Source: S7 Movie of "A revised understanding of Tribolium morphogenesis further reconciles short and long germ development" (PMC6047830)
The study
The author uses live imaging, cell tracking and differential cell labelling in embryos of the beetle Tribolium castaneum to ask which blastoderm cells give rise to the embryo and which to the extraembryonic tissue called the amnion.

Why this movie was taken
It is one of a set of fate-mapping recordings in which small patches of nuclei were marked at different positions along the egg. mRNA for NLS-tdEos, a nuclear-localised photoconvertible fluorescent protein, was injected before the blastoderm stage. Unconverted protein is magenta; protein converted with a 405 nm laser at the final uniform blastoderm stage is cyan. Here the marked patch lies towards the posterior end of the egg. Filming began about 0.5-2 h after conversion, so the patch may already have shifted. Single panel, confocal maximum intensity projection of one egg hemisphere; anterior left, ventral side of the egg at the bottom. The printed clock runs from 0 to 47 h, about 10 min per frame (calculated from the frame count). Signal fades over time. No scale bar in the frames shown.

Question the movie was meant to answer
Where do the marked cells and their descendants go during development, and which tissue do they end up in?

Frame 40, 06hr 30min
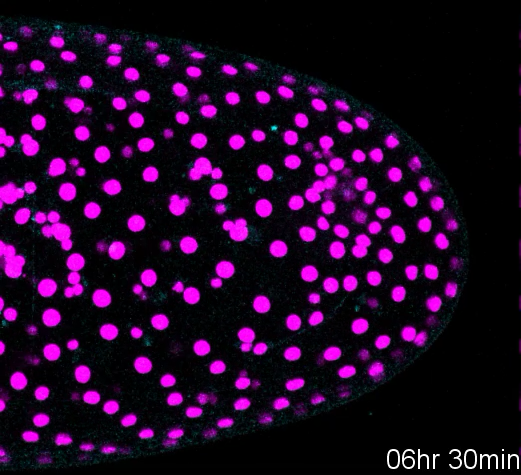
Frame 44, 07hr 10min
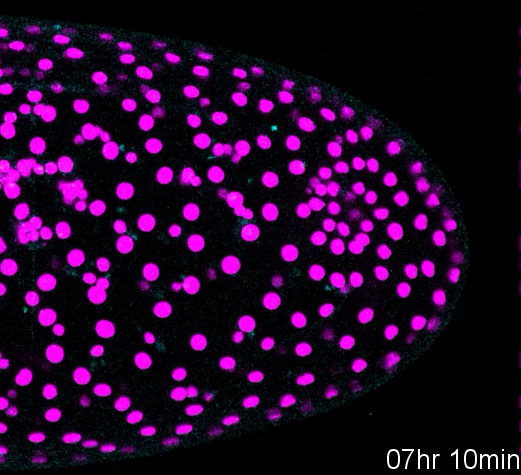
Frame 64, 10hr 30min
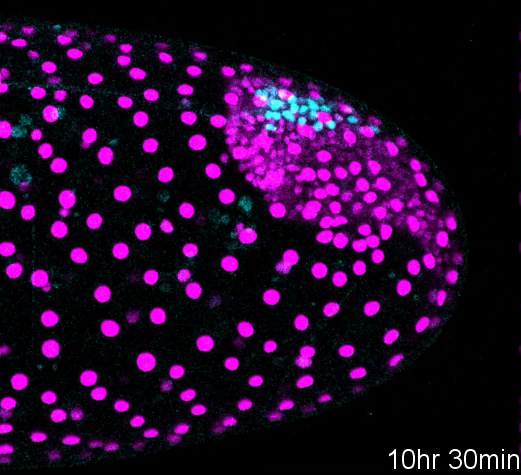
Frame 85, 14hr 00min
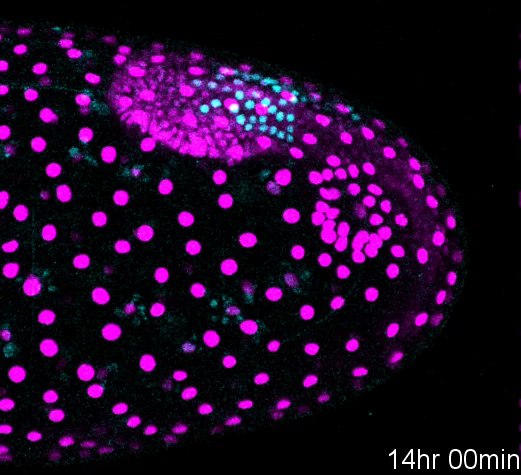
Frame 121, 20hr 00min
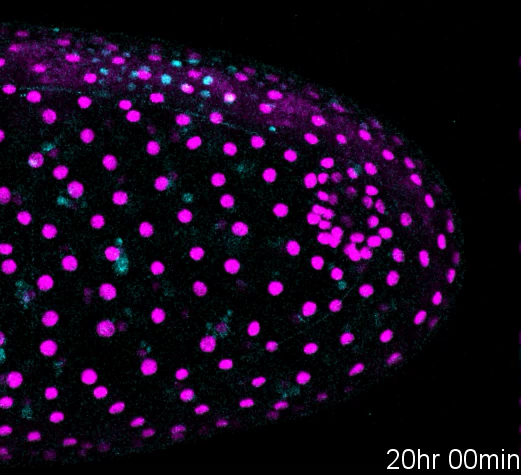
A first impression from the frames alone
Marked cells form a single-file row at the germband edge, then dim beneath it while superficial sisters stay bright. Seen: the edge withdraws to the marked group by about 15:50. At 16:00 the nearest marked nuclei form a regular row of narrow nuclei, and by 17:10-17:20 that row is blurred while rounder superficial neighbours remain bright. Inference: tissue presumed to be amnion may pass round a moving hinge into the embryo's layer, so one small patch would feed both tissues. The sharp alignment also suggests a mechanically distinct edge, perhaps a supracellular cable.

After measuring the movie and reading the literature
Marked cells roll around the embryo's edge
In one beetle egg, a line of marked cells at the side of the growing embryo dims while marked neighbours stay bright, most likely because the line is rolling around the embryo's edge into the deeper layer, which is the movement the source paper was written to report.

As a Tribolium germband lengthens, its upper sheet (once all called amnion) is continuous at its edges with the lower, embryonic sheet. The finding asks whether a line of marked nuclei at that edge is passing between sheets, and whether its neatness betrays a tension cable. The decisive test, the depth of the row in the S7 stack, could not be run: only a maximum projection exists here.

The line is real, in one embryo. Around 16:00 six to eight marked nuclei lie in one file along the ventral-facing edge, about 10 px apart against about 15 px in the next row. At frame 98, 8 of 8 edge nuclei are dimmer than all 6 inner nuclei; at frame 100, 6 of 6 are. The row mean falls 36-47% from frame 96 to 103-105, against about 9% for the brightest marked nuclei. The fall is uneven, the nuclei were hand-picked and not individually tracked, and late samples are as small as three. Bleaching and drift do not explain it: a static speck shows no trend and the egg moves at most 0.3 px per frame. After frame 109 the whole patch dims, so bulk movement matters later.

The best reading is that cells turn round the fold. Unmarked nuclei show a similar palisade before the marked ones arrive, as if the row is a place cells pass through (inference). In S5, another embryo, transverse sections show marked nuclei superficial, then at the edge, then deeper. In S2 the author's tracks cross the edge: 99 labelled objects fall to none.

The cable inference fails its simplest control. The inner row is at least as straight in 3 of 3 frames (0.7-1.2 against 1.4-1.9 px), and the S2 edge file is scalloped. Columnar edge cells at a fold would suffice (inference; the paper says edge cells are columnar). The established cable lies at the serosa-embryo boundary, earlier. A cable here is untested, not disproved.

The movement is the source paper's central claim: cells move around the germband edge throughout the posterior. S3 Fig appears to print this embryo at about frame 104, dim edge nuclei included. Whether this patch feeds both amnion and embryo stays open; the author could not settle the posterior cells' fate. The observation holds, the hinge idea is already published, and the mechanical addition is unsupported.

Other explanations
1. Bleaching, focus or stage drift: <3% for frames 95-105; stable speck, near-stable inner nuclei, drift at most 0.3 px.
2. Whole germband rolls or retreats dorsally without cells changing layer: about 9%. For: the group dims together after frame 109 and shifts anteriorly and dorsally. Against: within the window the ventral-facing row dims first, though egg curvature should favour it (inference); S5 sections show layer change in another embryo. Decisive test (z stack) not available.
3. Death or extrusion of the row: <2%; no fragmentation seen in the row, though fragments lie in the yolk.
4. Supracellular cable aligning the row: not supported and not tested; about 5% as cause of the alignment (not exclusive of involution). The inner row, away from the edge, is at least as straight: 0.9, 0.7, 1.2 px against 1.6, 1.9, 1.4 px (1 inner row, 3 frames, hand-picked). A fold line with columnar cells would also give a row. The known Tribolium cable is at the serosa-embryonic boundary around window closure. It needs actin, myosin or membrane label and a cut, none present here.

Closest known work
PMC6047830 (opened; source paper) is the nearest: same process and apparently the same embryo at nearly the same moment (S3 Fig). What is left as new is only the row's spacing and its brightness course in one embryo, a detail of the published movement.
PMC7645651 (opened, passages): actomyosin cable at the serosa-embryonic boundary during window closure; different edge, earlier stage.
PMC6794076 (opened, passages): involution of the posterior amniotic fold and a supracellular actin cable between serosa and germ rudiment; earlier.
PMC12538966 (opened, passages): contraction waves of extraembryonic membranes before late rupture; considered only for the germband jerks, different stage and tissue.
PMC13569860, PMC3828757, PMC4786423 (search results only, not opened).

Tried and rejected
Cable inferred from straightness: rejected as evidence. Bleaching, drift, repeated frames: rejected. Dimming stepped by germband jerks: the pattern jumps 15-24 px anteriorly at 84-85, 91-92, 95-96 and 100-101 (approximate, correlation 0.62-0.65), but the row does not step at 100-101 (112 to 113), so no link is claimed; S5 shifts were mixed. S2 edge file: residuals 5.4-12.3 px about a cubic, dominated by scalloping, so that edge file is not straight and does not support a taut line. Not runnable: depth from the z stack, actin or myosin imaging, laser cut.

